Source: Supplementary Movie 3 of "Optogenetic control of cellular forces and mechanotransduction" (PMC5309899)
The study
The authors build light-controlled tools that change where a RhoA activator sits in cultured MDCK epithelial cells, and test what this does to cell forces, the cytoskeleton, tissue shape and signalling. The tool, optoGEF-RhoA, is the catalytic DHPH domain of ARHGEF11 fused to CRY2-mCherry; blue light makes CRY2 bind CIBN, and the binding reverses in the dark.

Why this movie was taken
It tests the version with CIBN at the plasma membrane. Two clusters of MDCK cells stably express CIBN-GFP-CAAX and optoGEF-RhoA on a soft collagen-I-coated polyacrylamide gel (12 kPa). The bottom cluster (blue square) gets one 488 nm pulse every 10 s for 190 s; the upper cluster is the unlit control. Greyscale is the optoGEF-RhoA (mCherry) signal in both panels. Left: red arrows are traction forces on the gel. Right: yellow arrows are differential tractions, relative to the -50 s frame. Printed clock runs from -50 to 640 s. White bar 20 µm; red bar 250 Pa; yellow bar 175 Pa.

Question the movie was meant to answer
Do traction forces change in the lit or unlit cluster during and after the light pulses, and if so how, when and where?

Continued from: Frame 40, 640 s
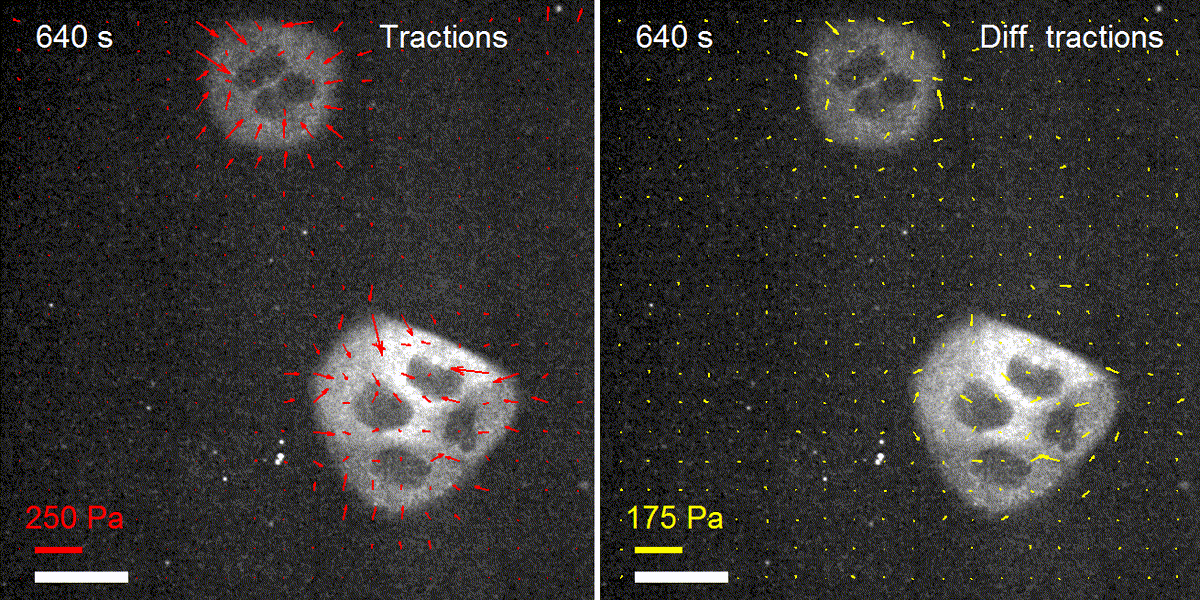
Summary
These MDCK islands hold a resting tension through actomyosin, pulling inward on the collagen through adhesions. From -50 to 0 s, optoGEF-RhoA was cytosolic and force steady. Blue light moved it to the plasma membrane by 10 s, with cell contacts brightest. Extra traction was clear by 20 s, reached about three-quarters of its plateau by 80 s and was nearly level by 110 to 130 s, while the activator stayed in place. Membrane-held GEF probably loads RhoA, and ROCK then raises myosin activity, until GAPs and myosin phosphatase balance it. RhoA-GTP and myosin were not imaged.

After the pulses, optoGEF and tension persisted at 220 s. Contacts began to dim by 280 s, and force followed: about 85% of the extra pull remained at 340 s, and most of the fall came between 310 and 430 s. By 490 s tension was near rest, and at 640 s the original pulls remained. The lit island barely changed outline, so it contracted nearly isometrically. The unlit island showed no recruitment and no comparable rise.

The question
Yes: tractions rise in the lit island and reverse after light. The 30 and 130 s frames show added, mostly inward pulls, strongest around the cell with most tool, at the ends of its straight edge and beneath its contacts. At 340 s the pull at the pointed end has roughly halved, but most others persist; by 640 s only small, patchy differences remain, similar to those in the unlit island.

The movie answers when and where clearly for this pair, but the cause only partly. Reversal with GEF release supports membrane recruitment as the driver. There is one island per condition, the control is dimmer and no lit island here lacks active GEF. However, in a companion movie of this study, the same light schedule sends the GEF to mitochondria and tractions fall, so light alone is an unlikely cause of the rise.

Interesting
First, pulls within one cell relax at different times. As the GEF begins to leave, the pull at the pointed end of the cell with most tool halves by 340 s, while opposed pulls beneath the same cell's contacts hold or grow, then collapse with the contact signal. Load may shift between its adhesions, or residual GEF may act locally. Confidence is moderate, since traction maps resolve nearby forces poorly. Test it by imaging paxillin and myosin, and lighting single cells.

Second, force levels off although optoGEF remains at the membrane. GAP or phosphatase balance, or limiting myosin, could explain this. In fibroblasts with a CRY2/CIBN tool built on the same GEF, peak stress saturates as light pulses lengthen (PMC9989885), so a step after light absorption may be limiting. The plateau is fairly certain, its cause is not. A RhoA biosensor and phosphatase inhibition would help separate them.

Third, raised tension leaves no obvious lasting change: pulls grow largely at existing sites, then return to near their starting pattern. This resembles the return to a contractile set point seen in single fibroblasts after RhoA activation (PMC9989885), even after 15 minutes of it (PMC5477492), so short loading need not be the reason. Confidence is moderate in the return, low in the reason. Longer or repeated light, with vinculin and actin imaging, would test whether islands have the same set point or a threshold for lasting change.

